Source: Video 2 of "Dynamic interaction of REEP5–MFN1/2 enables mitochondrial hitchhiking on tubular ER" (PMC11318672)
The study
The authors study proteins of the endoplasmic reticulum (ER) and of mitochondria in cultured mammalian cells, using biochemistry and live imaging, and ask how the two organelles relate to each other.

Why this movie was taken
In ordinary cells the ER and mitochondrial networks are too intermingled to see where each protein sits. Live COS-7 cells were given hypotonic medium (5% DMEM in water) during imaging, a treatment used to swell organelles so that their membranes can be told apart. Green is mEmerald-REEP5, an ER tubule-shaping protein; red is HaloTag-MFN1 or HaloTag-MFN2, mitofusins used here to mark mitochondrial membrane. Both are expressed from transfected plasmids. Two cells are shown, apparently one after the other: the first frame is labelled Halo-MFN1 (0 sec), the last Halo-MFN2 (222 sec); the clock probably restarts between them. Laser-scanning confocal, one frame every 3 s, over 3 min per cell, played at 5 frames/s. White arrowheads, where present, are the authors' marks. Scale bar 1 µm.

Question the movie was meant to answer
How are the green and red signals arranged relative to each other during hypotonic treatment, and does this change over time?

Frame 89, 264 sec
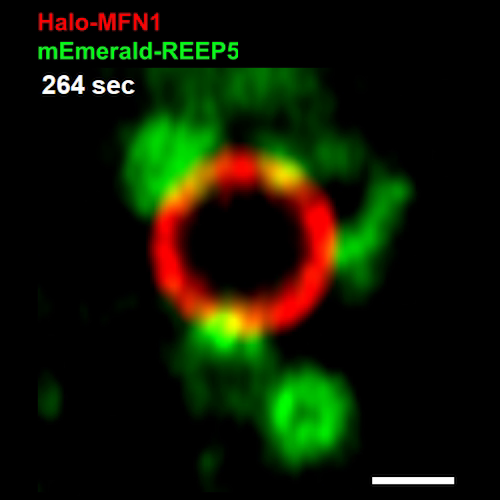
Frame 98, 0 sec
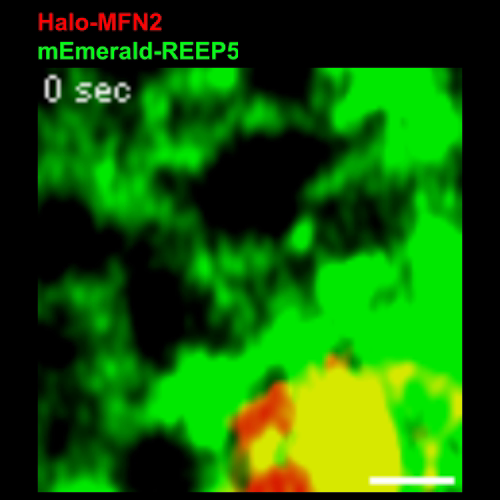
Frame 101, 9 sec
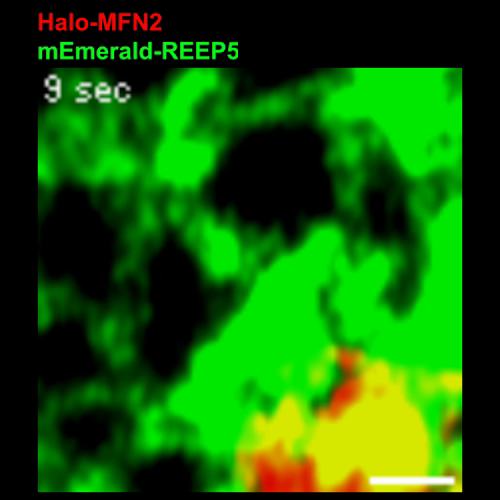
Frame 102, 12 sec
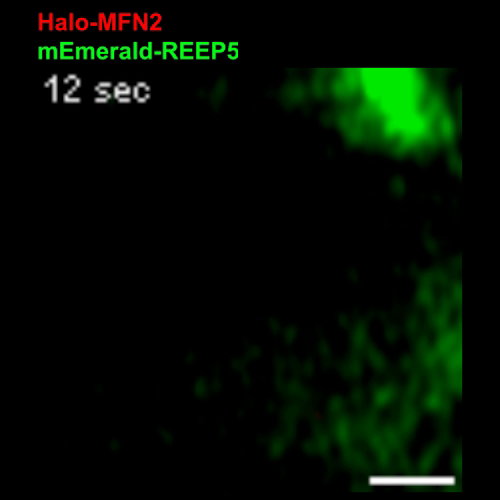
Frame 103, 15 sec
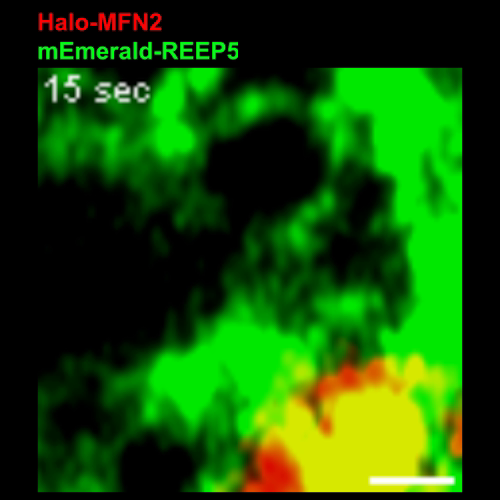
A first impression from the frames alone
REEP5 is concentrated where ER touches mitofusin membrane, more than along the rest of the same ER. Seen: at 249-264 s the contact on the MFN1 ring is a compact spot brighter in REEP5 than the ER tail and vesicle behind it. In the MFN2 cell the contact-facing side of the ER vesicle is much denser than its far wall at 132-222 s. Inference: REEP5 may be retained or gathered at the contact, possibly by binding mitofusin, so it may help build the tether and not simply report ER shape. Alternatives: several tubules stacked there, a tilted wall, saturation, or blur adding signal. Both cells showing the same asymmetry makes it worth testing.

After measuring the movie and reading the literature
ER protein REEP5 bright where ER touches mitochondria
In water-swollen cells the ER protein REEP5 looks brightest at some of the spots where ER touches mitochondria; the authors report this themselves, and their own control movie shows that brightness alone does not prove that mitochondrial proteins hold it there.

When cells swell in dilute medium, ER vesicles and stubs stay attached to ballooned mitochondria. The first reader saw REEP5 concentrated where the two meet and suggested that mitofusin holds it there. The test that would settle this, a general ER marker in the same cell without clipping, is not in the movie, and the nearest controls partly go against it.

The brightness is there in 3 of 4 REEP5 cells. In the MFN2 cell the wall facing the mitochondrion is 1.9-3.7 times brighter than the far wall in 10 of 10 frames of one vesicle. In the MFN1 cell the contact spot beats green away from mitochondria in 8 of 9 frames, though the vesicle behind ties with it at 261 s. In Video 1 the MFN2 cell repeats it (32 of 34 frames) and the MFN1 cell does not (2 of 10). Contact pixels are clipped, so true density is unknown. A second ER vesicle on the same MFN1 ring is no more lopsided than free vesicles (0.93-1.26 against 1.01 and 1.28), and free puncta in the MFN2 cell reach the same ceiling. MFN1 enrichment, claimed by the authors, is not visible in the movie.

Is it specific? Video 3 uses cells without mitofusins, one displayed per condition. Sec61beta already has a saturated patch at one of two contacts and an equal one off that mitochondrion. REEP5 without mitofusin is contact-biased; the REEP5+MFN2 vesicle is not. After bleaching, REEP5 at the contact keeps 42 of 114 grey levels with MFN2 and none without; Sec61beta keeps none either way. That favours binding. But in the same panel REEP5 off mitochondria is kept equally (36% against 32% on mitochondria), including an untouched vesicle, so disconnected ER could also explain it. A reviewer had raised general mobility.

My reading, inferred: crowded ER explains part of the brightness and mitofusin binding, supported elsewhere in the paper by pull-down and C-terminus recruitment, may add retention. The movie cannot separate them.

As a finding this is not new. The text, Video 2 caption and Fig. 2A state the enrichment, and Fig. 2B performs nearly the proposed test. The nearest other result opened is VAPB, enriched and slowed at ER-mitochondria contacts. What is left is a small caveat: steady brightness needs an unclipped ratio to Sec61beta, and the bleach result needs non-contact ER measured beside it.

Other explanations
1. Geometry alone: stacked tubules, tilted wall, collapsed membrane (about 30%). For: equal bright patches off the mitochondrion; one asymmetric and one symmetric ER vesicle in contact, in 2 cells. Against: the paper's direct pull-down and C-terminus recruitment show that binding exists.

2. Mitofusin binding alone (about 15%). For: MFN2-dependent retention in 1 displayed cell against 1, pull-down, C-terminus recruitment. Against: Sec61beta patch without mitofusin, symmetric neighbour on the MFN1 ring, retention equally good off mitochondria.

3. Display clipping or red bleed as sole cause (about 5%). Clipping is heavy but compresses contrast; bleed is small.

4. General slow mobility or disconnected ER explaining the bleach result (a reviewer raised mobility; about 5% as the whole story of the brightness). For: a check. Against: it does not explain brightness before bleaching.

Bleach geometry: all four marked contacts lie outside the boxes, so my first-draft contrast between panels was too strong. Gaps read from a check are about 8 px (REEP5 without MFN2), 11 (Sec61beta without), 14 (REEP5 with), 5 (Sec61beta with), and the panels have different scales; the retained contact is among the farthest.

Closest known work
PMC11318672 (source; opened): same cells, same claim, same proposed mechanism. Left as new: only a caveat about the controls, from one cell per condition.

PMC10830423 (opened): VAPB enriched and slowed in a central subdomain of ER-mitochondria contacts in COS7 and drawn to mitochondria by its partner PTPIP51. Same kind of behaviour; different tether, no swelling, single-molecule data.

PMC9076876 (opened): mitofusins enriched at mitochondria-peroxisome contacts; different organelle.

PMC6733880 (opened): hypotonic swelling to resolve ER and mitochondrial membranes; method only.

PMC11069511 (opened): giant organelle vesicles by hypotonic medium; ER vesicles touching other organelles; no REEP5 in the passages read.

King et al. 2020, the cited method source, was not found by search.

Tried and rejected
First ring script failed on a library error, rewritten; the ring fit is poor when red is broken (frames 132, 162). First centres for the MFN1 neighbour vesicle were wrong, superseded by; frame 64 of a check missed the vesicle and is not used. The measure can see asymmetry (1.9-3.7 in the MFN2 cell; 1.01 and 1.28 on free vesicles). Video 3 green without MFN2 also flickers before bleaching (REEP5 contact 166, 48, 77, 61, 113), so focus adds noise. Video 3 'on/off red' in a check uses mitochondrial red thresholds, not a hand-drawn contact. My earlier reading that bleach geometry favoured one panel was checked and narrowed. Videos 4-16 show other experiments and were not opened.

